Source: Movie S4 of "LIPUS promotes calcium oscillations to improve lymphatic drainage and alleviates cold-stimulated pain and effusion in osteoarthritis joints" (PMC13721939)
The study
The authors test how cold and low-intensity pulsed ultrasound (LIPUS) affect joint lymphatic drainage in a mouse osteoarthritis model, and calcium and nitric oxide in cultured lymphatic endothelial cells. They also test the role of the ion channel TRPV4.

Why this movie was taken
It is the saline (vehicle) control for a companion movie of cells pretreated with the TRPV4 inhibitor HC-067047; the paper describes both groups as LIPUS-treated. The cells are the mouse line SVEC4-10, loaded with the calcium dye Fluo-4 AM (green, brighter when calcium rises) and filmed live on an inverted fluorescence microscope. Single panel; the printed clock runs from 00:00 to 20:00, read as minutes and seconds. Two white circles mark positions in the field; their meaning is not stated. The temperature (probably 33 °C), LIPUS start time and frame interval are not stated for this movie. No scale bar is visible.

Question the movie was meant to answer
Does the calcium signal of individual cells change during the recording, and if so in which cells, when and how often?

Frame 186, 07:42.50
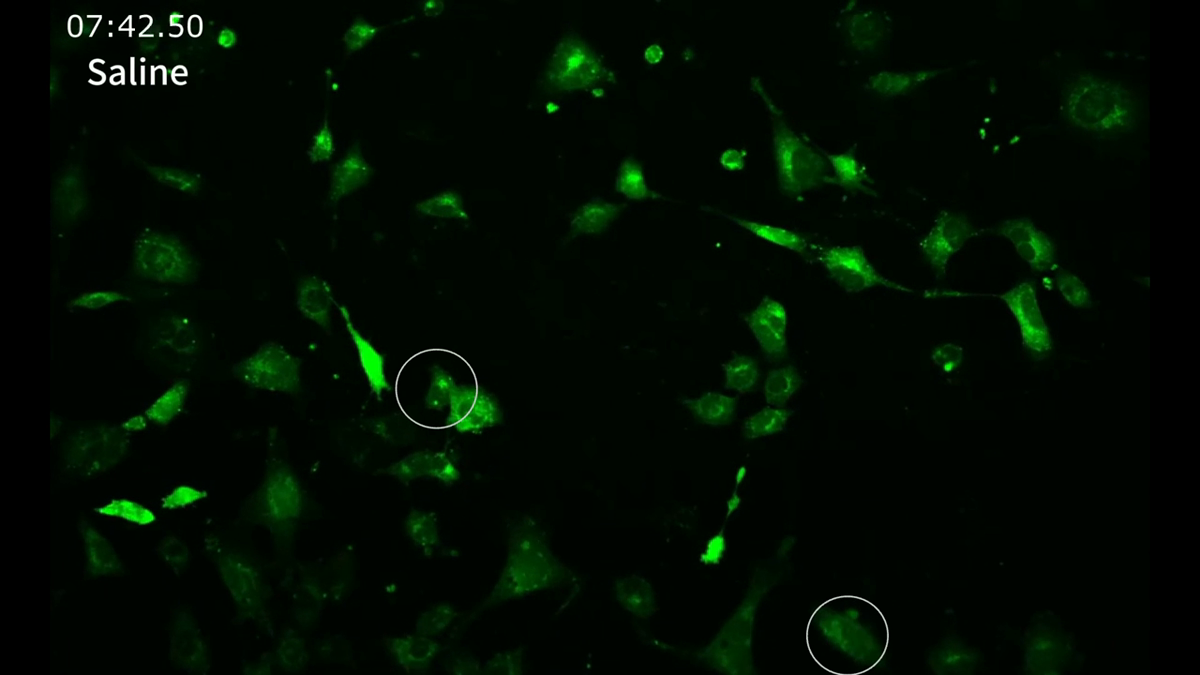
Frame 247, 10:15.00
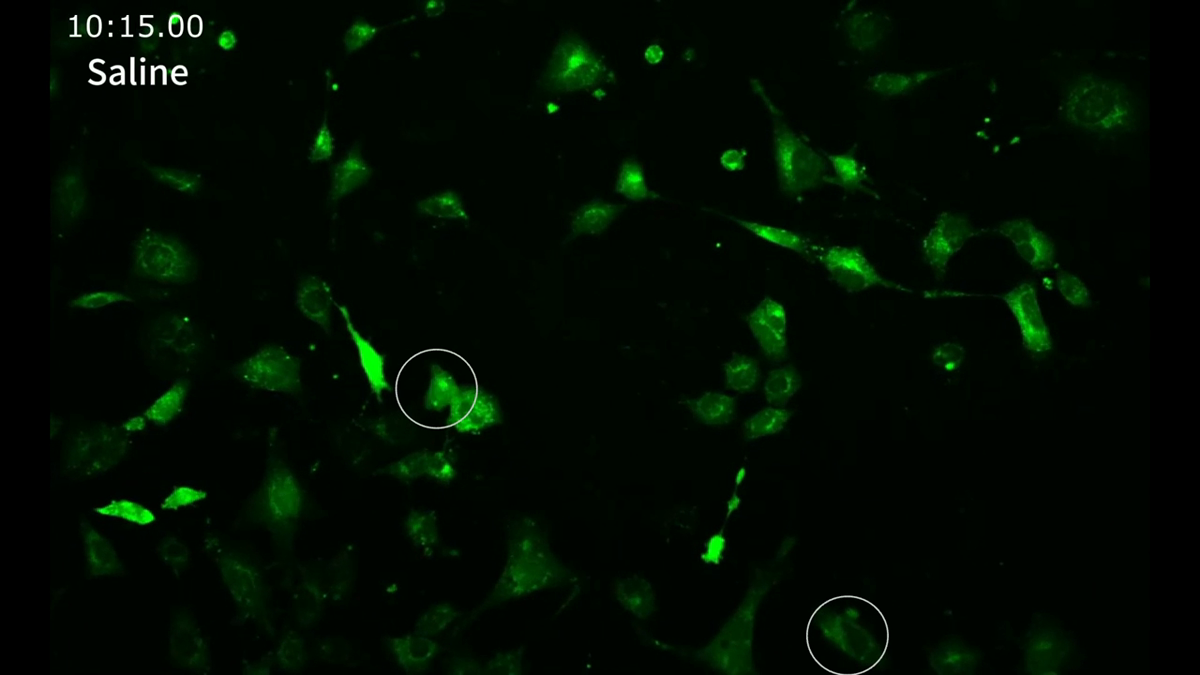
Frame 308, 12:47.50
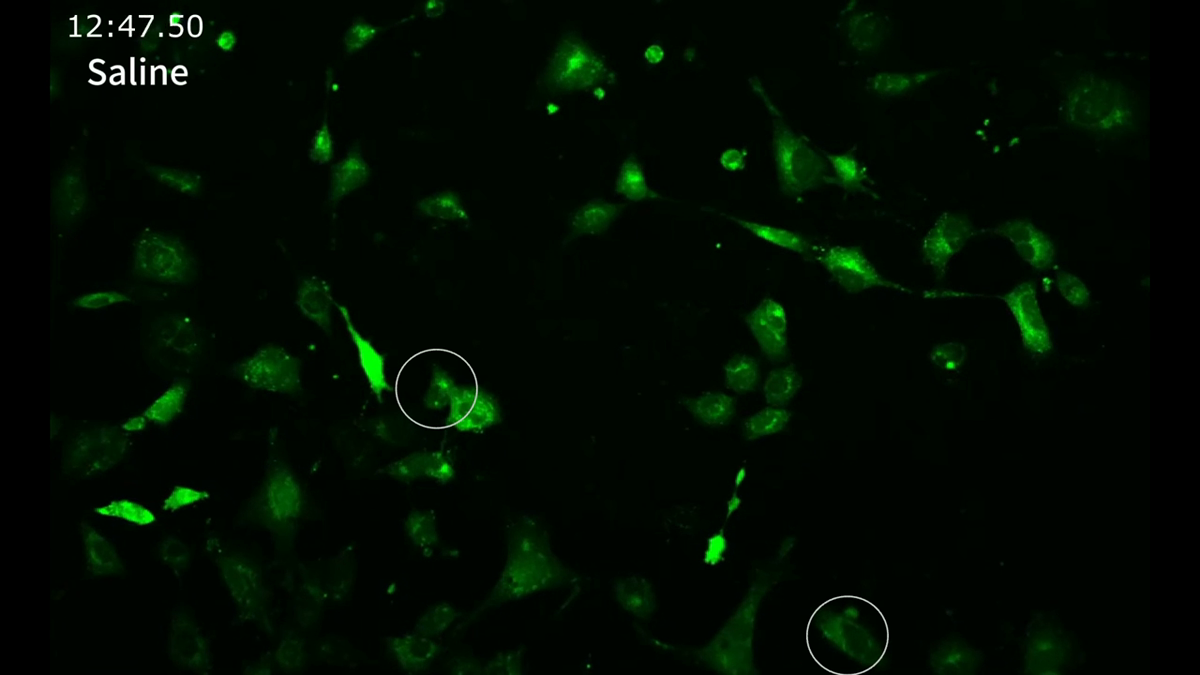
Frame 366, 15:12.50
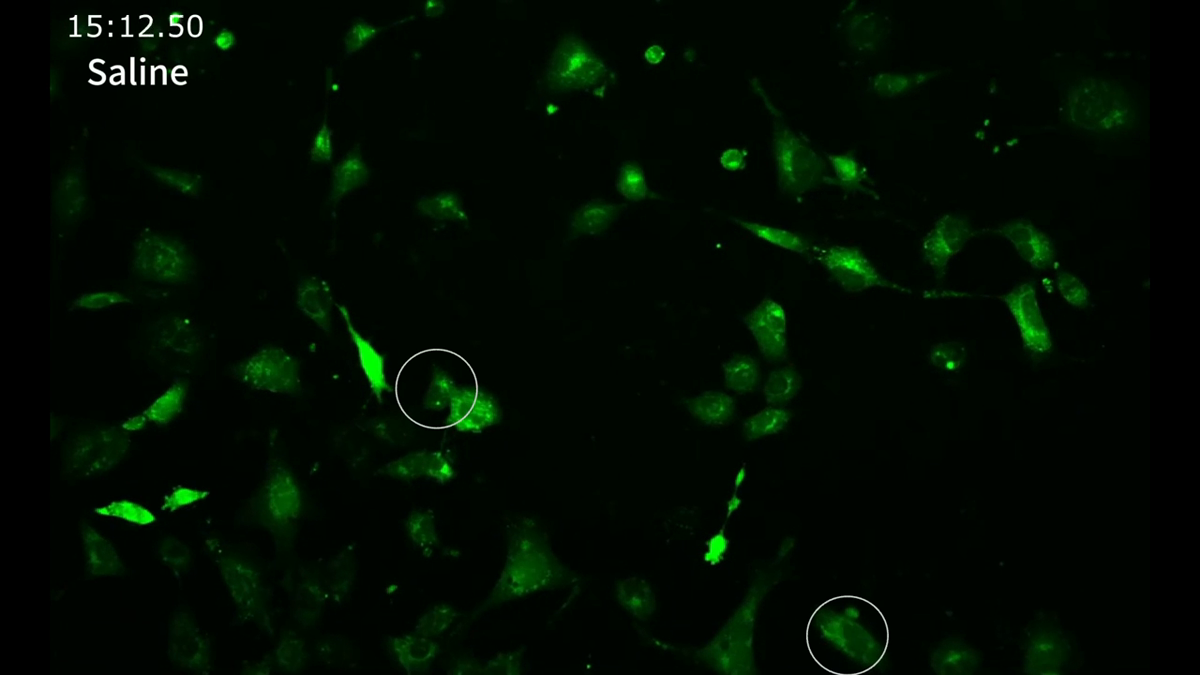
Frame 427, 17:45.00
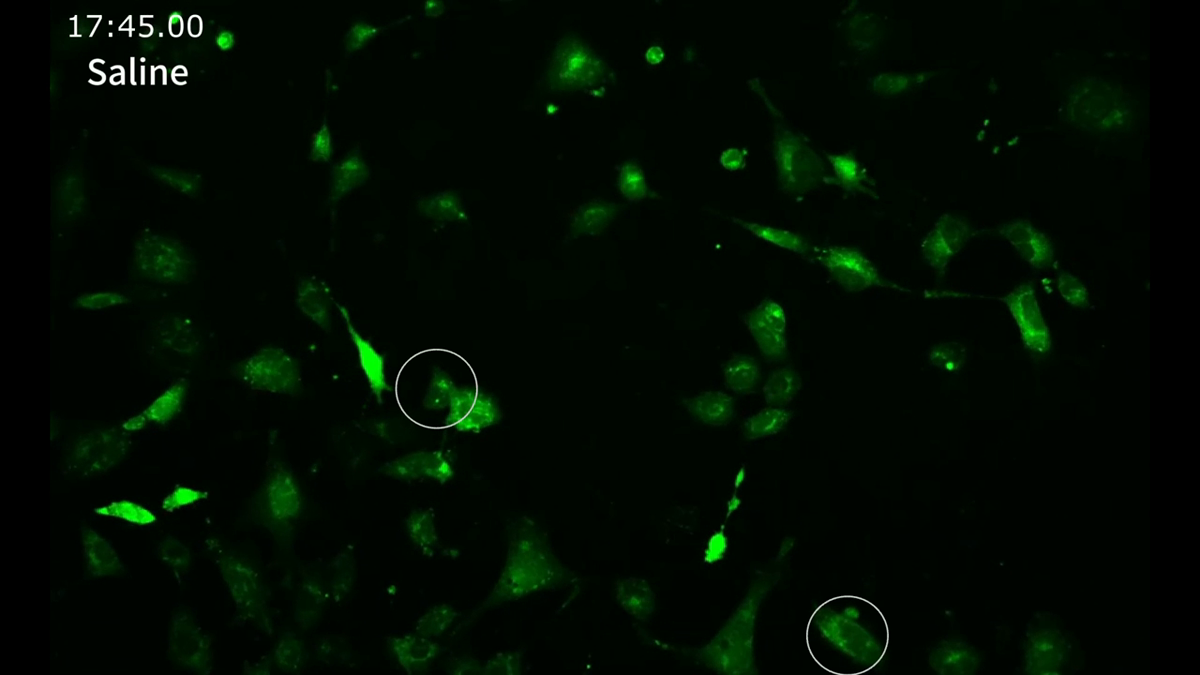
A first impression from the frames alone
One cell becomes a slow calcium oscillator, and its last interval is shorter. Frames: after about seven quiet minutes this cell fires four whole-cell Fluo-4 transients. Steep rises begin near 07:40, 11:20, 14:45 and 17:10, giving intervals of about 3.7, 3.5 and 2.4 min. Each rise fills the dark nuclear area while the outline stays nearly unchanged, and nearby lower-edge cells only drift. The fourth event starts from a higher base. Established knowledge: endothelial oscillations usually need cycles of IP3-receptor release and store refilling, which calcium entry can drive. Inference: the shorter last interval could mean growing entry or faster refilling, so the cell may be accelerating rather than adapting to the stimulus. Three intervals in one cell are weak evidence, and the baseline rise may be partly focus drift.

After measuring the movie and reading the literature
Repeated calcium pulses in one cell, acceleration unproven
One circled lymphatic endothelial cell really does give four slow calcium pulses after seven quiet minutes, but its single shorter gap was not followed by another early pulse and most of the rise in its resting signal is focus drift, so one cell with three intervals gives no good evidence of speeding up.

What is missing comes first: there are no raw images, no sham or blocker test, no stated ultrasound onset, and the record ends 2.9 minutes after the last pulse. Everything here concerns one cell, four pulses and three intervals.

The pulses are real. After seven quiet minutes the cell in the lower circle brightens four times, at 7:50, 11:32, 15:05 and 17:32. Its nucleus fills in and its outline barely moves. It rises by 0.47-1.20 of its starting brightness while three neighbours change by at most 0.10. In the nuclear area all four pass 1.25 times baseline; averaged over segments of the whole cell none does, so the series is modest. Half-rise intervals are 3.58, 3.54 and 2.34 minutes. Images update every 10.7 s, so the last is truly shorter.

Acceleration is not supported. The base before event four is largely optical: top cells dim to 0.63, bottom cells brighten to 1.21, and one jump at 18:37 restores both. Against my reading, a rise of 0.03-0.23 from event two to four survives division by each of five references; but the fourth pulse is smaller than the third in all five. A cell keeping 2.34 minutes or less should fire by 19.5 minutes. It did not, although injected copies of its own pulses, even at 0.3 size, would have been detected to at least 19.88. The next interval is thus at least about 2.7 minutes. Interval scatter of 20-30% gives so short a last interval in 5-15% of three-interval trains; scatter of 10% almost never does, and the true scatter is unknown. A brief speeding-up cannot be excluded.

Other movies do not tie shortening to ultrasound. At 33 C without it, one rod-shaped body, perhaps not a cell, flashes at 5.8, 5.2 and 3.7 minutes. A circled 37 C cell has gaps of about 2.4 and 1.2 minutes and then stops.

The source paper makes calcium oscillation its headline and counts such peaks in Fig. 8. Its figure images were unavailable; S7 and S8 contain no calcium data. Slow ultrasound-evoked oscillations of 231 +/- 92 s are known in a pancreatic line, and random spike intervals are known in several cell types.

Conclusion: the observation stands; acceleration, cause and mechanism do not. The pulses are the paper's own result, and the interval sequence alone is too little to count as new.

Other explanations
1) True acceleration by growing entry or faster refilling, about 8%. For: 2.34 v. about 3.56 min; 0.03-0.23 residual base rise with all five references. Against: no fifth event by 20 min; corrected amplitude of event 4 is lower than that of event 3 with 5 of 5 references. A brief speeding-up that then stopped cannot be excluded. 2) Focus or illumination making the pulses, <2%: neighbours and background do not pulse; it does explain most of the slow base rise. 3) Shape change, about 3%: outline almost constant, nucleus fills in. 4) LIPUS as trigger: cannot tell. Onset is not stated, and a body in the 33 C movie flashes repeatedly without it. 5) TRPV4, IP3 receptor or store-operated entry as engine: untested here.

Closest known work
All opened as passages, not in full. Nearest: PMC13721939 (source): same cells and movie, counts pulses; left over is only the interval sequence of one cell. PMC12021083 (overlapping authors): same LIPUS settings in chondrocytes, more and larger peaks, TRPV4-dependent, delayed peaks in a few cells, and peaks without LIPUS; no interval trend in passages read. PMC7290496: ultrasound evokes delayed slow-periodic oscillations, period 231 +/- 92 s, in HIT-T15 cells via P2Y and store-operated channels; our 140-215 s fall in that spread; differs in cell and ultrasound (45 MHz). PMC2917103: Ca2+ spike intervals are random in several cell types, SD linear with mean. PMC12373179: HEK293 trains can have segments of different mean interval; at least 11 spikes needed for mean interval, 15 for SD; we have 4. PMC4385995: shear evokes a Ca2+ transient in human LECs from stores plus CRAC entry; not a spike train.

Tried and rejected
Focus artefact for the pulses. Base rise as mainly biological (opposite drift top v. bottom, reset at 18:37), though my first statement that no rise remains held for the left neighbour only and is withdrawn. Late frames spliced from the start: no supporting evidence, best match frame 1 still differs by 1.1-1.6 grey levels. Synchrony with the upper circled cell: rejected, one transient near 10:32. A 37 C oscillator at the image edge: dropped, it moves and is cut by the border. Tile hits on clock digits and moving debris were not counted.

